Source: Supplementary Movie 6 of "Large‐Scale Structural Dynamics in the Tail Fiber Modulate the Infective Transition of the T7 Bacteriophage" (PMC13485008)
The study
The authors use conventional and high-speed atomic force microscopy (HS-AFM), molecular dynamics simulation and X-ray scattering to study the structure of T7 tail fibers, which are L-shaped trimers of the protein gp17, about 40 nm long, with a proximal and a distal section. Six fibers connect to the tail tube of each phage.

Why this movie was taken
Most HS-AFM in the study is on isolated fibers; this one scans whole T7 phage, with fibers still attached, immobilised on a surface in buffer, with no host cell. There is no fluorescent marker: colour is height (dark low, bright high; printed scale 0 to 22 nm). Two stacked panels carry the same clock. The upper looks like the height image; the lower looks like a filtered, edge-enhanced version of the same view, but the paper text does not explain it. No structure is labelled in the frames. Scale bar 10 nm; 11 frames from 0.0 to 1.4 s, about 0.14 s apart.

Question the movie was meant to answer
What, if anything, do tail fibers attached to a whole phage do over time?

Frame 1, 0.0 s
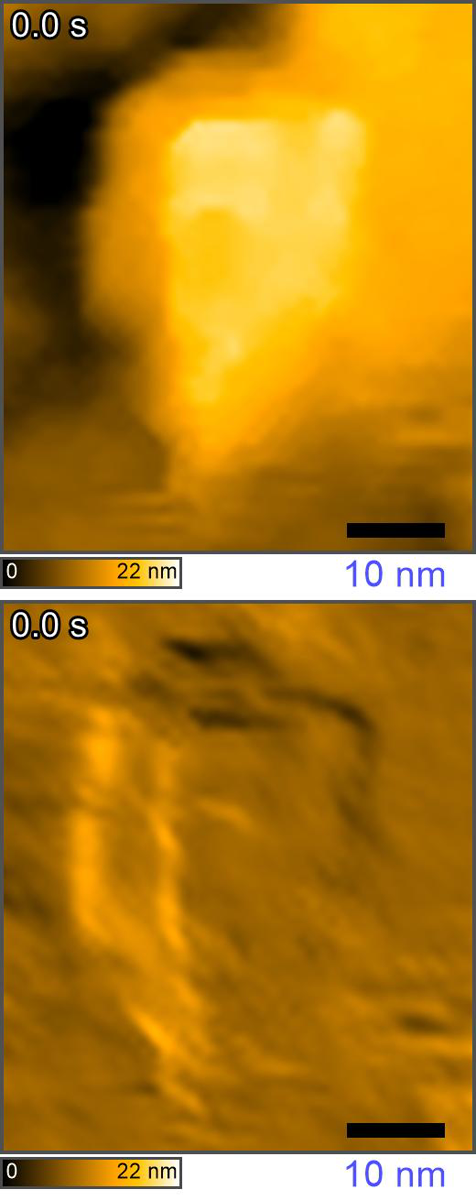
T7 is a short-tailed phage of *E. coli*: an icosahedral capsid holding the DNA, a stubby tapered tail, and six gp17 fibers docked between tail adaptor and nozzle (PMC6702177). Each fiber's distal tip recognises lipopolysaccharide. On free T7 the flexible fibers appear to bind the capsid with their tips (PMC5345008), and brief release was proposed to let the phage "walk" over a host, although tracking of single virions fitted rolling better (PMC9569847). With no host here, any fiber movement would have to come from thermal motion, intrinsic flexibility or the scanning tip.

At the start, the particle presents a raised, tapering body about 20 nm wide and 36 nm long, with a lower shelf along one flank. The taper would suit the tail, but portal and tail together measure only 29 by 17.5 nm (PMC6702177), so the identification is a guess; the field is smaller than a whole capsid. The lower view follows the slope of the height image, so its two bright flank lines, about 7 nm apart, mark where height climbs onto the shelf and then onto the body. They are steps, not crests. The shelf between them could be a fiber pressed against the virion, or just the virion's shape. No freely extended L-shaped fiber is evident. One frame cannot show motion, so the test is whether these edges bend or shift independently of the body.

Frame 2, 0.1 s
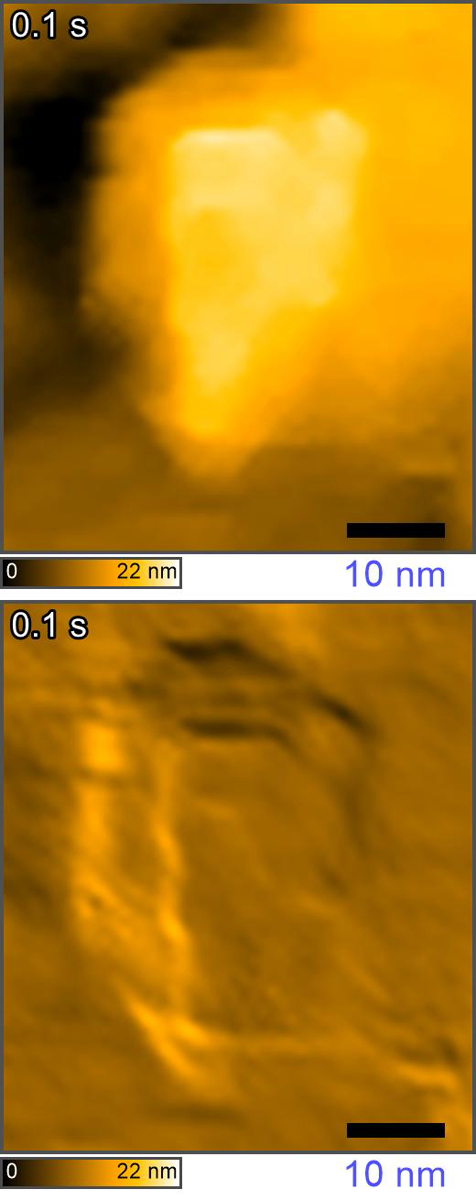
The virion stays anchored, and the only clear change is around the body's narrow end. The body and its two flank edges hold their positions and their spacing of about 7 nm, so the whole phage has not drifted or rolled. The outer edge looks more broken, but it does not bend or swing away.

At the narrow end, the earlier streaks have given way to a sharper border, and the slope view now shows a faint line running sideways for about 20 nm, then angling away for about 8 nm to the edge of the view. That length would fit part of a 40 nm gp17 fiber. A free fiber should fluctuate far faster than one 0.14 s scan and smear into streaks, becoming traceable only when it pauses against the surface or virion. So a fiber may have settled here briefly, but this is a guess: along the straight part, height simply falls from the virion to the lower ground with no crest, as expected where the virion's border slopes down. Only the angled far part has a low crest, under 1 nm. Better tip tracking of a fixed border could explain the line, so it needs to persist or move independently.

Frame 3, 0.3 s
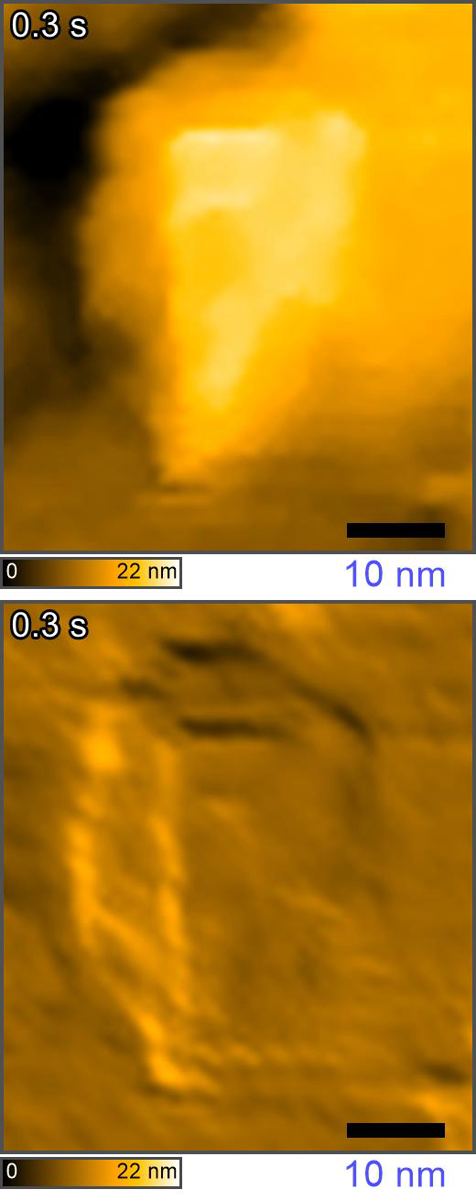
The virion stays anchored while its narrow end changes again, so the mobile part, if there is one, may lie there. The broad part of the body and the upper stretches of both flank edges hold position. The faint sideways line has not persisted as a continuous edge: it is now a row of four or five short segments about 3 to 5 nm apart, roughly 1 nm further from the body. This weakens the idea that a fiber had settled there stably.

A partly held fiber, fluctuating during the scan, could look broken like this. In earlier electron microscopy, the distal half of gp17 appeared as a chain of nodules, so a distal section is possible. But the segments sit on a falling slope with no crest in the height view, and probe feedback ringing at a steep edge could also produce such marks.

The outer edge now runs more continuously into the narrow end, where the bright junction lies a few nanometres further out. That could be a flexing fiber or tail tip, but streaks there make the tracking uncertain.

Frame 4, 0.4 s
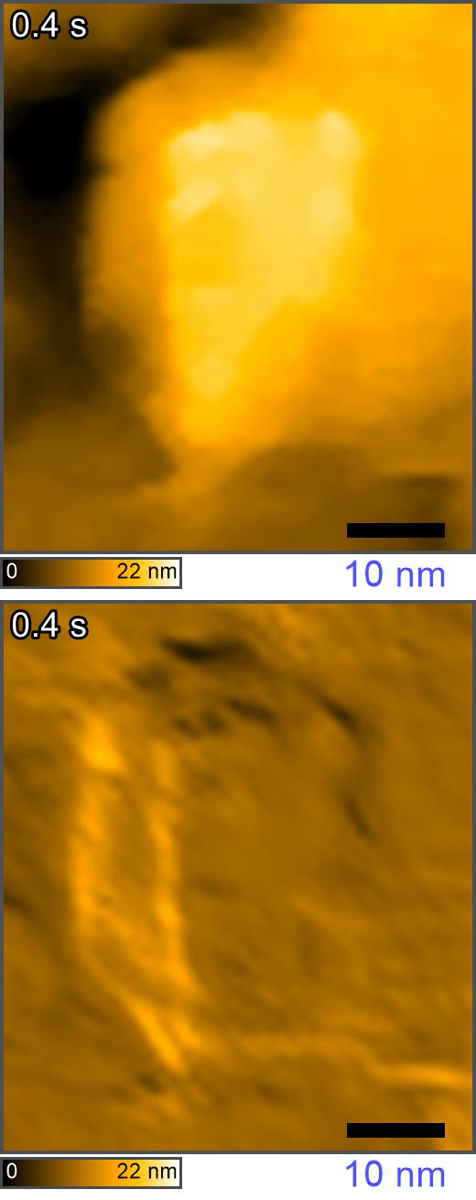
The low border beside the virion's narrow end is traced as a continuous line again, while the virion stays anchored and the upper flank edges keep their positions and spacing. From the junction, the line runs sideways for about 17 nm, steps about 3 nm away from the body, then continues as a sharper segment of roughly 10 nm to the edge of the view.

This return to its 0.1 s path, including the outward step, partly revives the idea of an attached gp17 fiber that is intermittently held and traced, with the step perhaps a bend. The row of short segments did not last, so reading it as distal nodules is weaker. Against a fiber, the inner stretch still has no crest; only the far segment stands up to 1 nm proud. A fixed border, better tracked, fits equally well.

The bright junction has drawn back slightly, and a low extension flares beyond the narrow end. The body's opposite, broad end changes in the same scan: its straight border breaks up, and part of it lies about 1.7 nm further out. Change is therefore not special to the narrow end, and I would not call either shift directed movement.

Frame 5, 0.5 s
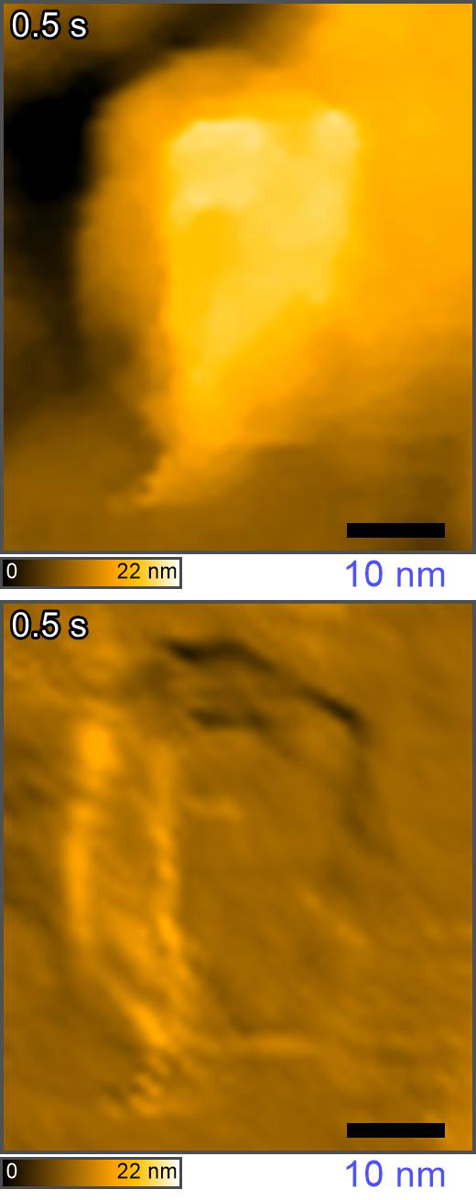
The virion stays anchored while something at its narrow end becomes more prominent. The low flare of the last scan is now a raised, tapering projection about 6 nm long, slanting toward the outer-edge side. Its border is serrated, with short marks roughly 2 nm apart. If successive scan lines run across it, each tooth spans only two or three lines, so a partly held strand shifting within milliseconds could produce them. That would suit thermal motion of a gp17 segment or the tail tip, but tip pushing or feedback ringing could produce the same serration; the marks at the broad end one scan earlier show that fixed borders here can break up too.

Meanwhile the sideways line has shortened to roughly 12 to 15 nm. Its inner part holds its position, whereas the outer segment beyond the step is gone, so that step is weak evidence for a bend. One fiber may have moved from there to the new projection, but no continuous path links them, and two separate features are equally possible. The flank edges show no sideways swing.

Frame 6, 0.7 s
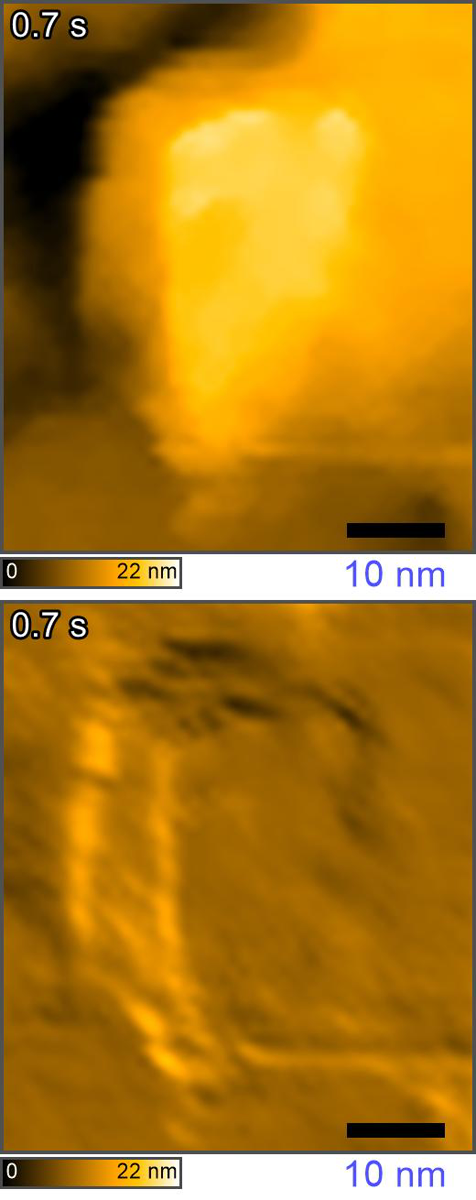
The virion stays anchored, but the low feature beside its narrow end is now at its clearest. The sideways line runs about 24 nm to the edge of the view, about 1.5 nm further from the body than before, and most of its length now carries a thin crest in the height view. This is the best case yet for a real strand, perhaps a gp17 fiber resting briefly. But the crest is only about 0.2 to 0.5 nm high along most of that length, whereas isolated fibers in the authors' other scans stand roughly 3 to 4 nm, and it is level with the scan streaks to within about 0.3 nm, so a few mistracked scan lines could draw it. It also forks near its far end, one arm running straight on and the other angling away; a single L-shaped fiber should bend, not fork.

The slanted projection has gone, leaving a low, diffuse extension beyond the narrow end. A mobile segment could have come loose or moved, but no path links it to the line.

The broad end is broken up again, as at 0.4 s, although the body's flank holds still. Probe tracking can fragment a border, which weakens a reading of serration as strand motion.

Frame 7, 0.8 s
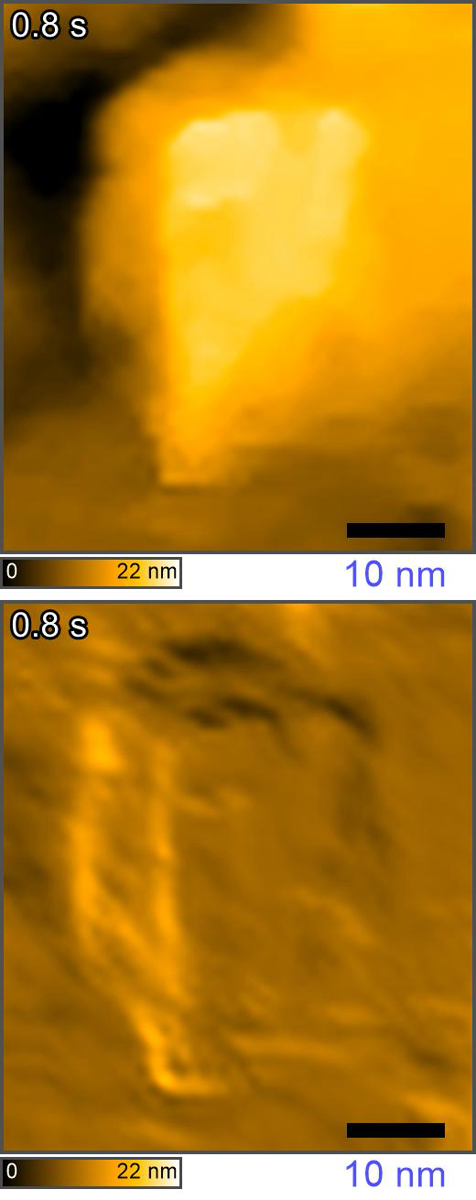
The virion stays anchored while its narrow end goes from diffuse to sharply defined. The outer edge now runs almost unbroken into this end and turns abruptly into a foot about 7 nm long, with a matching flat border in the height view. A gp17 segment or the tail tip may have been held still long enough to be traced. The corner recalls gp17's L shape, but it also outlines the body, so I would not call it the fiber's bend. The flat cut-off lies parallel to the earlier streaks, so a segment slipping away between scan lines, or a tip-tracking jump, could also produce it.

The sideways line has faded to about 12 to 15 nm and lies roughly 1 nm nearer the body, close to its 0.4 and 0.5 s path. Its continuous thin crest has gone from the height view, so the 0.7 s case for a real strand is weaker; at most, contact was brief. The broad end remains fragmented, and the upper flank edges still show no swing.

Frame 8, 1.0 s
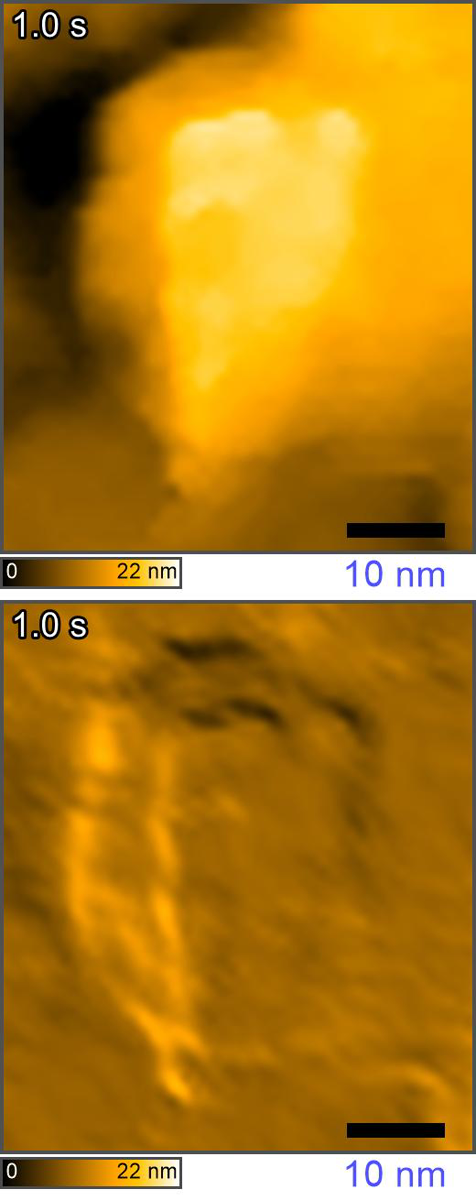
The virion stays anchored, while its narrow end changes from a sharp foot to a short, slanted stub. The 7 nm foot has gone after one scan, and the height view shows a narrow, ragged tip in place of the flat edge. Whatever was traced there was not stably held, which further weakens any reading of that corner as gp17's fixed bend.

The outer edge now forks near the junction. One arm, roughly 5 nm long, crosses beneath the inner edge, and the other continues outward as the stub, about 5 nm long. A loosely attached fiber segment crossing the tail could look like this, or two fibers could overlap, but the body's border meeting a badly tracked tip would too.

The sideways line has almost vanished. A short arc is clearer at the edge of the view, near where the outer segment lay at 0.1 and 0.4 s, with no path joining it to the body. The upper flank edges hold position. The broad end, however, is still traced as two offset pieces, so change is strongest at the narrow end but not confined to it, and nothing swings in one direction.

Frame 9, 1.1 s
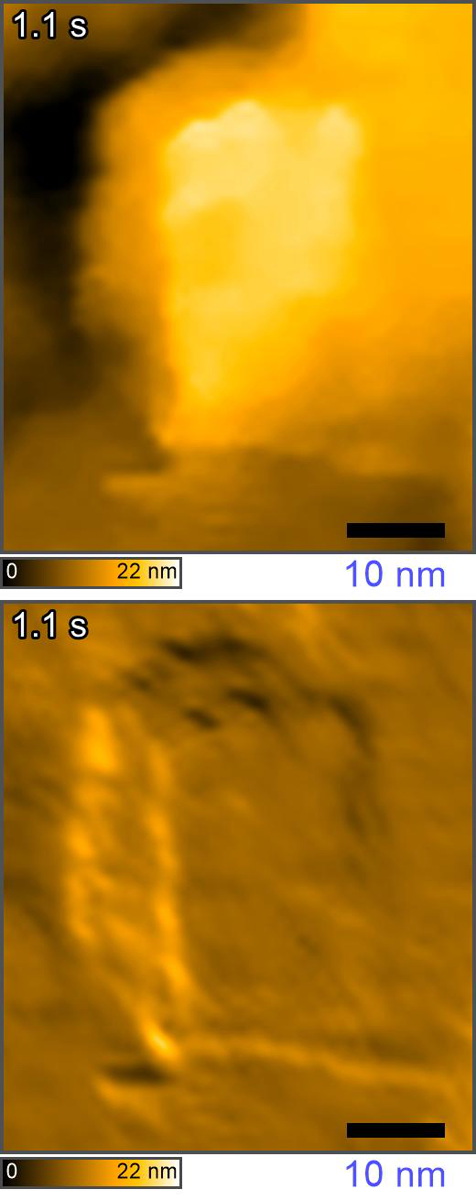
The virion stays anchored, and the line beside its narrow end is back after almost vanishing one scan earlier. It again runs nearly 30 nm from the junction to the edge of the view, without the 0.7 s fork, but now slants steadily away from the body by about 4 nm over that length. The slanted stub and crossing arm have gone, which weakens the idea of overlapping fibers.

A loose pattern is emerging: the long line also appeared at 0.1, 0.4 and 0.7 s, and was short or faint when a projection, foot or stub stood out at 0.5, 0.8 and 1.0 s; 0.3 s fits neither group neatly. One tethered gp17 fiber switching between brief resting positions could do this, and the changed slant could be bending, but no scan shows the transition.

The line mostly coincides with the shelf's border, and only a stretch of about 6 nm midway carries a crest, up to 1 nm high, so intermittent tracking of a fixed border could alternate in the same way. A low, flat streak beyond the narrow end suggests either a segment slipping between scan lines or a tip jump. Part of the broad end also lies about 1 nm further out. The upper flank edges still do not swing.

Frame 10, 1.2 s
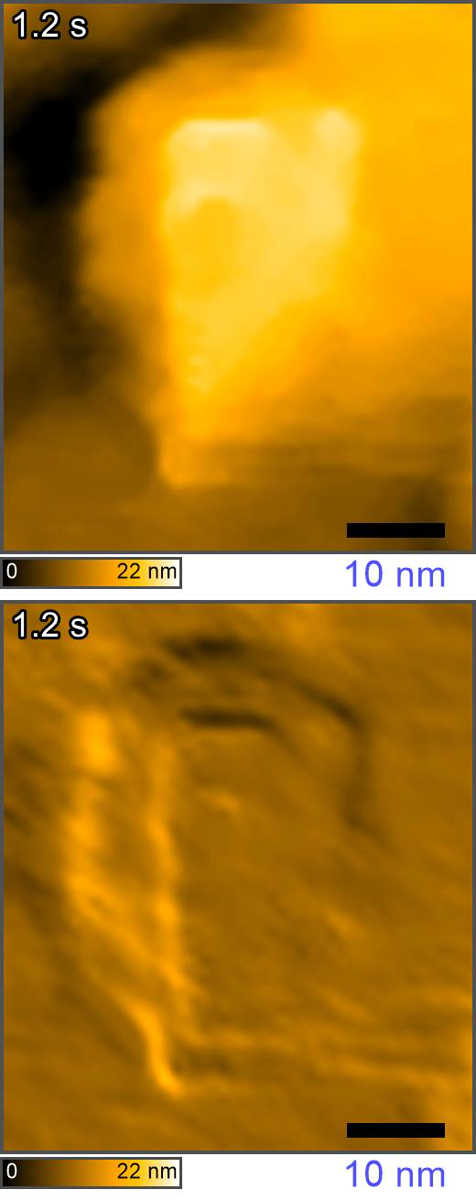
The virion stays anchored while its narrow end lengthens again: the outer edge now continues about 3 nm past the previous junction in a smooth double curve, and the height view extends by a similar amount. The flat streak beyond this end has gone, so a gp17 segment or the tail tip was probably held steadier during this scan. Similar extensions have reversed within a scan or two, so this looks like fluctuation, not directed extension.

The sideways line is fainter and broken, but it can still be followed to the edge of the view and now meets the inner edge in a corner, separate from the extension. Because both features appear together, a single fiber switching between them is less likely; two fibers, or a fixed border beside a mobile tip, fit better.

The body's broad end flattens along the streak direction and draws in by up to about 1.7 nm, as it looked in the first three scans. A shift of that size at a border far from the narrow end, probably from probe tracking, means small end changes need caution. The upper flank edges show no swing.

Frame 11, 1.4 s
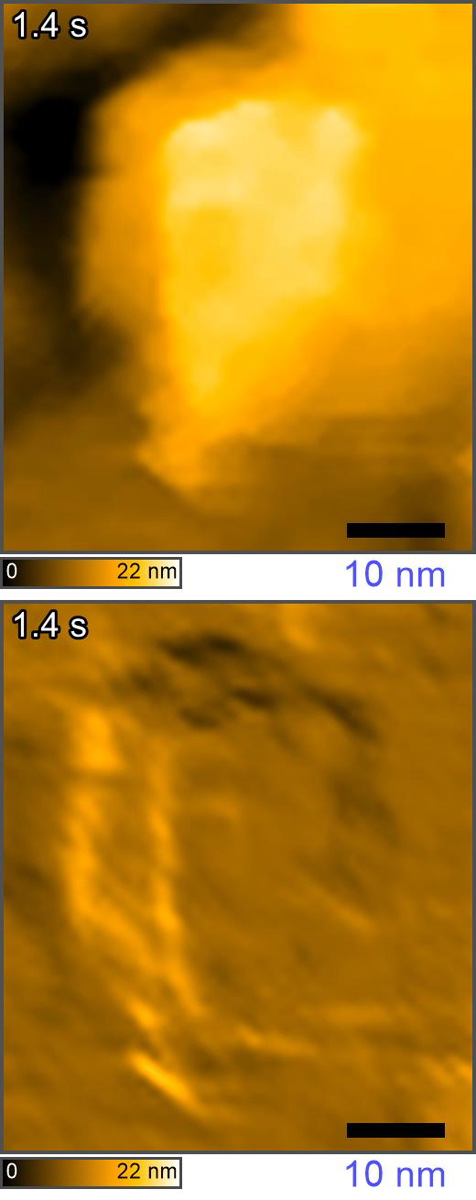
The virion stays anchored while its narrow end is rearranged once more. The smooth double curve of the last scan has broken: the outer edge stops short, and a separate slanted segment about 10 nm long lies beyond it, starting some 2 to 3 nm to the outer side. The height view flares the same way, so the traced surface really differs there. A loosely held gp17 segment or the tail tip flexing sideways could do this, but a jump in probe tracking could also offset the border.

The sideways line is down to a piece of about 7 nm plus faint fragments, and the broad end has become ragged and lies up to 1.7 nm further out again. Poorer tracking across the particle may therefore explain part of the change.

Over 1.4 s, the upper flank edges stay within about 1.5 nm and no L-shaped fiber extends or refolds traceably. The movie suggests reversible, undirected change, strongest at the narrow end but also present at the broad end, compatible with tethered flexible fibers but not proof of them; without a host, it cannot show receptor-triggered motion.

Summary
T7 carries six gp17 fibers around a short tail. In an infection their distal tips bind lipopolysaccharide, and on free virions the flexible fibers appear to bind the capsid with their tips (PMC5345008). With no host here, only thermal motion, intrinsic flexibility or the scanning tip could move them.

Over 1.4 s the virion stayed anchored. Its tapering body, perhaps the tail, and the upper stretches of two flank edges about 7 nm apart kept their places within about 1.5 nm. These edges are height steps onto a shelf and then the body, not raised strands. The narrow end changed from scan to scan: a projection at 0.5 s, a sharp foot at 0.8 s, a ragged stub at 1.0 s, a smooth extension at 1.2 s and an offset segment at 1.4 s. A low sideways line beside it was long at 0.1, 0.4, 0.7 and 1.1 s, and short, broken or nearly absent at most other times. The broad end changed too, by up to about 3 nm, switching between a straight border (0.0 to 0.3 and 1.2 s) and a broken one (0.4, 0.7 to 1.1 and 1.4 s). These changes reversed and had no consistent direction. They suggest loosely held gp17 segments or a flexible tail tip, but unstable probe tracking of fixed edges could look the same.

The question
The movie answers this only partly. The authors list it as showing bending of phage-attached fibers; the narrow end is where that would have to be, but no fiber can be identified securely, and none visibly detaches, swings out or refolds. If the flank shelf is a fiber, its upper part stays held against the virion throughout (0.0 to 1.4 s). If the sideways line is a fiber, it is only intermittently held or traceable, and its far part changes course: stepped at 0.4 s, level at 0.7 s, slanting at 1.1 s. Against this, it is mostly a falling border; its continuous crest at 0.7 s is mostly under 0.5 nm, whereas isolated gp17 in the authors' other scans stands roughly 3 to 4 nm. The best reading is local, reversible change, not directed movement. Changes at the broad end show that tracking alone may mimic some of it. One scan per 0.14 s is also too slow to follow a free fiber, and receptor-triggered behaviour was not tested.

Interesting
1. The outer edge keeps a bent course, roughly 23 nm along the flank and then up to 17 nm inward. The total, near 40 nm, and the shelf's width of about 7 nm, against about 5 nm for isolated fibers, could suit one gp17 fiber folded along the virion. Confidence is low, because the line is a step that outlines the shelf. Image fiberless gp17-mutant particles, or label gp17 with antibody.

2. The flanks stay steady while the ends vary. Fibers could be held along part of their length with a segment left mobile. However, the steady flanks cross the scan lines, whereas the sideways line and the broad end, which vary, run nearly parallel to them. I am sure of the contrast, but scan geometry may be its cause. Rotate the scan direction, lower the force and compare fiberless particles.

3. The sideways line returns close to two tracks, its inner part beside the body and its outer part about 3 nm further away (0.1, 0.4, 1.1 and 1.2 s). A tethered fiber might revisit favoured contacts, as sampling a host would require. Confidence is low: 11 scans cannot establish dwell times, and a fixed edge could reappear too. Use line scanning for millisecond dwell times, longer movies, and surfaces with and without lipopolysaccharide.

